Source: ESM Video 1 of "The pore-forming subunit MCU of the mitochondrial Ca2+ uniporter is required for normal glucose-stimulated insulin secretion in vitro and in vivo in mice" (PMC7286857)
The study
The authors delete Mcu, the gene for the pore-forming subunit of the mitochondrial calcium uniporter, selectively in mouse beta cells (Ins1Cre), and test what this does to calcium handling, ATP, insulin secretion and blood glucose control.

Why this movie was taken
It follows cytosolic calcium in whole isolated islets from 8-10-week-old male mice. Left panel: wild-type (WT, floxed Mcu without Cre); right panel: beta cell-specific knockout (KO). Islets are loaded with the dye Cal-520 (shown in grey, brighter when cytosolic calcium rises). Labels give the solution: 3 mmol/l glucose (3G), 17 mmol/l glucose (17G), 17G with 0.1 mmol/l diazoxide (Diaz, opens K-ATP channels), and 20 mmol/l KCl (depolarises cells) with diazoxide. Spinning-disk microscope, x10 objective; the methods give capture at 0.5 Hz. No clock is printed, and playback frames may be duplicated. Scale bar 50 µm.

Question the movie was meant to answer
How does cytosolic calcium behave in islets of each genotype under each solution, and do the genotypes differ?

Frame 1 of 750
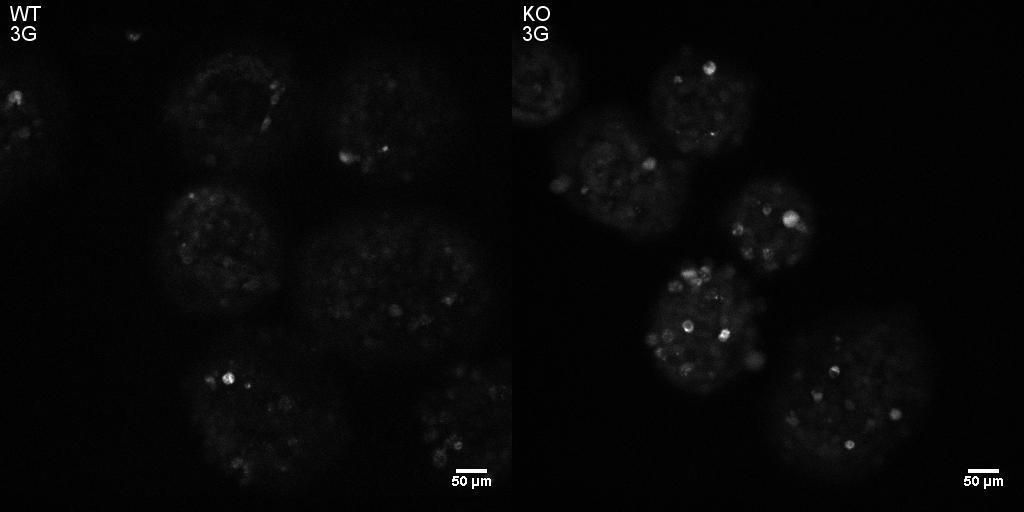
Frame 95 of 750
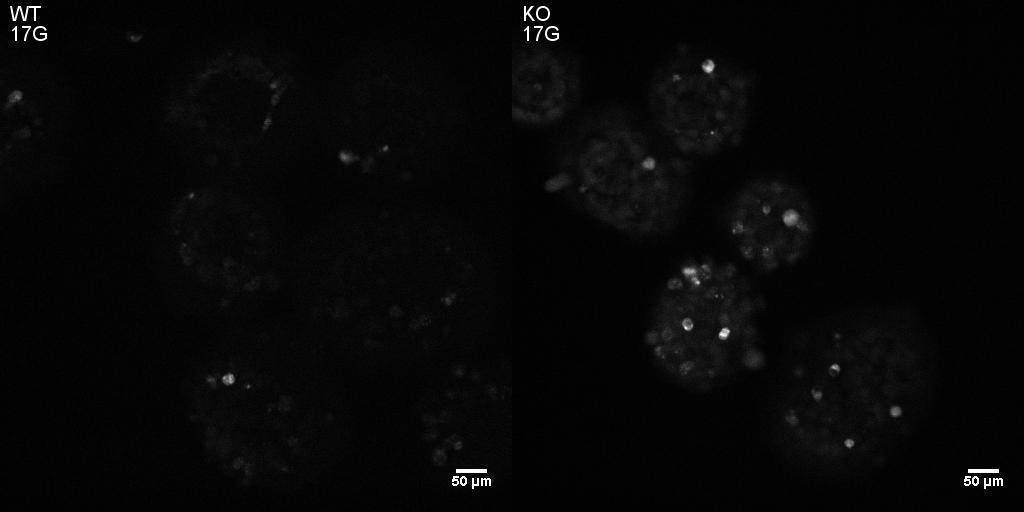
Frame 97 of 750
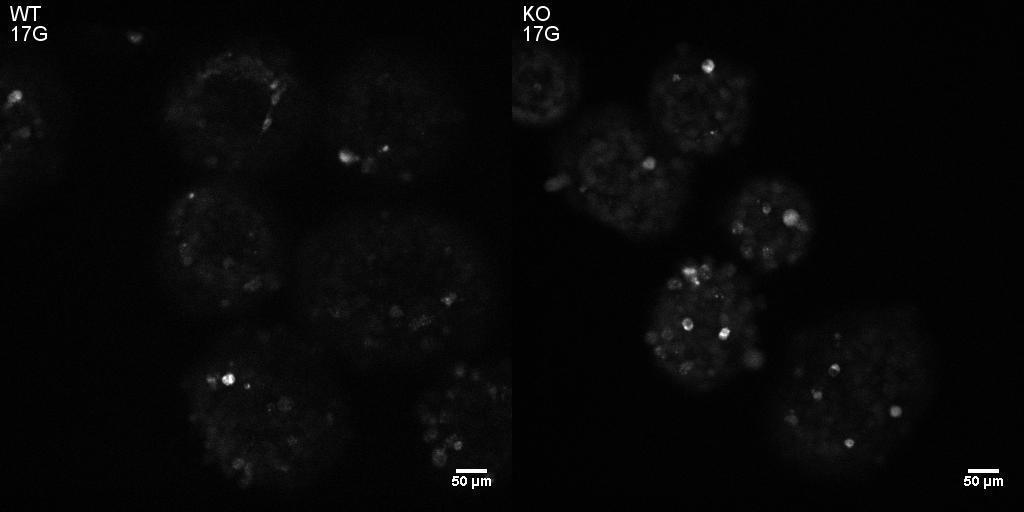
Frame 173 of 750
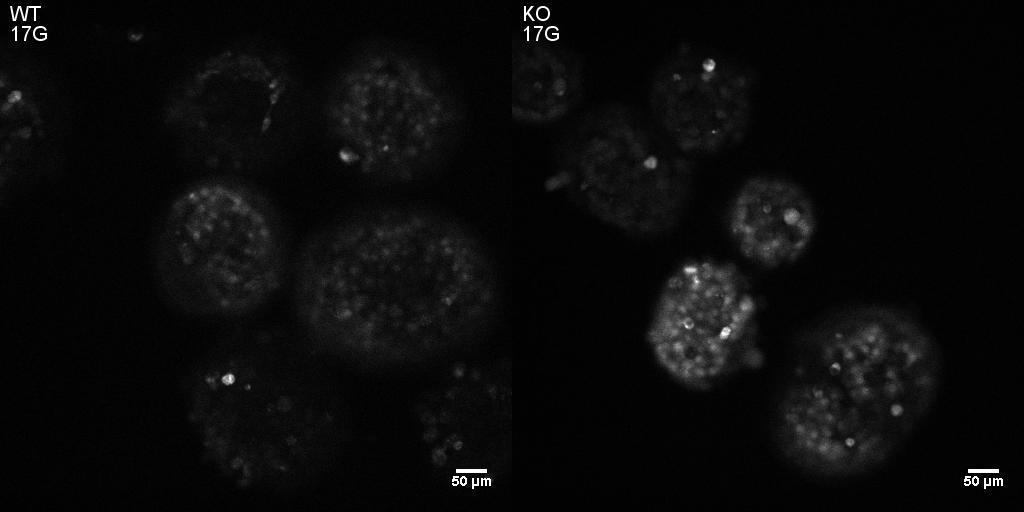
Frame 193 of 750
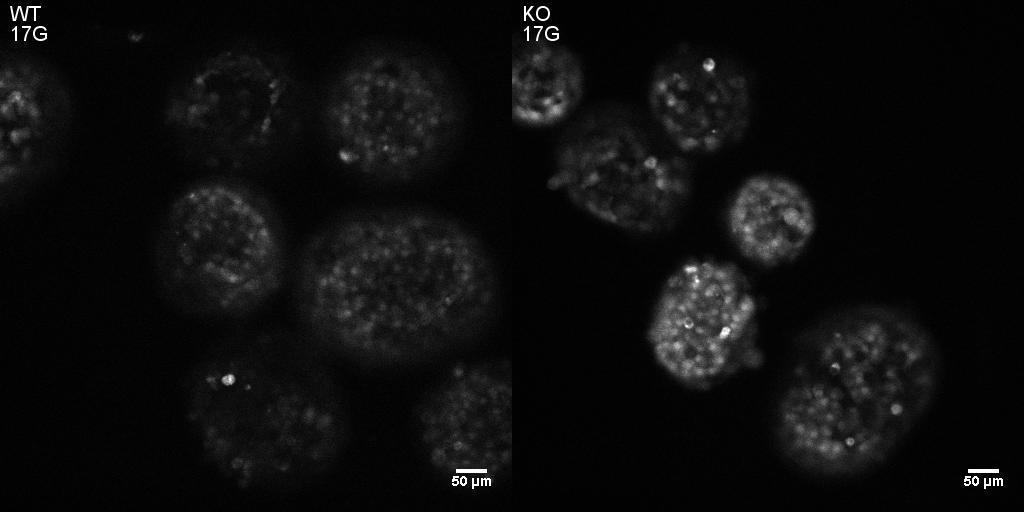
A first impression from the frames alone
Some persistently bright cells appear to run opposite to the beta cells and may be living alpha cells. Seen: these cells are distinct in 3G, fade or merge into the tissue during the glucose plateau, stand out again once beta cells are silenced (KO about 556-706, WT about 599-684), and become less distinct again in KCl. The ring-shaped KO cell looks brighter itself at 556 than at 535. Note 1 favoured damage because the cells stayed bright at frame 95, but beta cells responded only after about 160, so that test may have preceded glucose arrival. Established: alpha cells are active at low glucose, and active beta and delta cells can restrain them by paracrine signals. Inference: a subset may be alpha cells released from inhibition under diazoxide. Lower contrast against bright neighbours, or a small depth shift as islets move, could mimic this. If real, these cells are not a perfectly neutral reference for correcting WT flicker.

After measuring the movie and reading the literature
Bright islet spots seem opposite mainly through contrast
Cells that stay bright seem to return when beta cells are silenced, but the measured light of all 30 tracked cells fell at that moment, so the effect is mainly contrast; a small opposite signal hidden under stray light remains possible in a few, and nothing identifies them as alpha cells.

Two limits first: no stain or death dye identifies these cells, and the size of an opposite response depends on how much stray light from beta cells falls on them. Within those limits, an opposite calcium response is not shown.

The appearance is real. Cells bright at 3 mmol/l glucose sink into the lit tissue during the 17 mmol/l plateau and stand out again in diazoxide; core-to-surround contrast followed this course in 11 of 12 named cells, some only slightly. 

Their own light behaves differently. When diazoxide silenced the beta cells, raw light fell in all 12 named cells and all 30 tracked objects. The ring cell lost 18 grey levels while its surround lost 24. It was not brighter after frame 535: its area mean went from 67 to 59 and its brightest pixel from 164 to 167. Subtracting the whole surround makes 7 of 12 appear to rise, because the surround falls further.

At glucose onset, 20 of 20 KO objects rose. In WT, after flicker correction, 5 of 10 rose, 1 was flat and 4 fell, so WT onset does not decide the matter.

Several results go against a pure contrast account. Raw light in the plateau was below 3G in 13 of 30, including the ring; these cells then fell further in diazoxide instead of recovering. Part of this is a focus event at KO frame 253, when 6 of 20 KO cells stepped down 12-17%. Using dark spots inside islets to estimate haze, the corrected diazoxide step is positive in 0, 1 or 3 of 20 KO cells and 1, 3 or 3 of 10 WT cells at low, middle and median haze. The ring and top-margin cells stay negative throughout. One KO upper-left cell gave +2.2 after trend removal and kept falling in KCl. A small hidden opposite signal in a few cells is therefore possible.

A blind search found only edge objects brightening in diazoxide, but would miss many modest responses. The second movie uses another sensor and islets and cannot test this.

The first reader is right that beta cells respond only after frame 160, so frame 95 was no evidence of damage, and that these objects are not a neutral reference. Damage is likewise unproven.

The paper shows the spots unlabelled in Fig. 2a and plots islet averages. Inverse traces from glucagon-stained cells are already published (PMC4390334), and diazoxide lowered alpha-cell calcium at low glucose (PMC3471958). Conclusion: a mixed group, apparent opposition mainly contrast, identity and cause untested.

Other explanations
(1) Alpha cells with a real opposite calcium response: about 10% for at least one cell. For: published inverse glucagon-positive traces (PMC4390334); positive haze-corrected steps at median haze in a few cells; lower plateau light in 13 of 30. Against: raw fall in 30 of 30 at diazoxide; 20 of 20 KO rise at onset; those dimmer in the plateau did not recover; 0 of 20 KO positive at low haze; 100 uM diazoxide lowers alpha-cell calcium at low glucose (PMC3471958). (2) Live non-beta cells that are bright without measurable response: about 25% for some; compatible with the main reading and untested. (3) Depth or motion alone: shown at frame 253, with steps down in 6 of 20 KO cells, but lateral shift across diazoxide was at most 0.5 px; contributes to plateau fade, does not explain diazoxide contrast alone. (4) Ordinary responding beta cells among the bright objects: several lower- and small-islet KO cells couple at about 1-2 to surround, so the group is mixed. (5) WT lamp flicker: average +11.5% in the onset window; it invalidated my earlier WT onset count, now corrected.

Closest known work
Nearest: PMC4390334 (passages opened). Same: calcium-dye-loaded whole mouse islets, low/high glucose and KCl, cells opposite to beta cells; there they stained for glucagon and were about 5% of measured cells. Differs: no diazoxide found in the passages, and here raw light is not opposite at diazoxide in 30 of 30. PMC3471958 (passages opened): 100 uM diazoxide at 1 mM glucose weakened oscillations in 55% of oscillating alpha cells and lowered signal 22.6%; same dose, but low glucose. PMC5767697 (abstract; passage search, a check, returned only a reference): beta cells restrain alpha cells through delta cells, the proposed mechanism. PMC13124488 (passages opened): islet imaging guidance warning about detector saturation; no matching result in those passages. Left as new: nothing established; diazoxide release of alpha cells at 17 mM glucose is untested here.

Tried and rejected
My first count of 30 of 30 rising at glucose onset: withdrawn for WT because of flicker; now 20 of 20 KO and 5 of 10 WT. Full surround subtraction as proof of opposition: rejected, it creates positive steps where raw light falls. Lowest tissue ratio as haze constant: rejected because edge pixels dominate; replaced by interior dark spots. Blind raw search as proof of absence: only partial, poor injection sensitivity. Edge spheres as opposite cells: rejected, they also rise at onset and in KCl. Variance search for low-glucose oscillators: top spots were not the named cells; drift not excluded. First registration script failed on a version error.

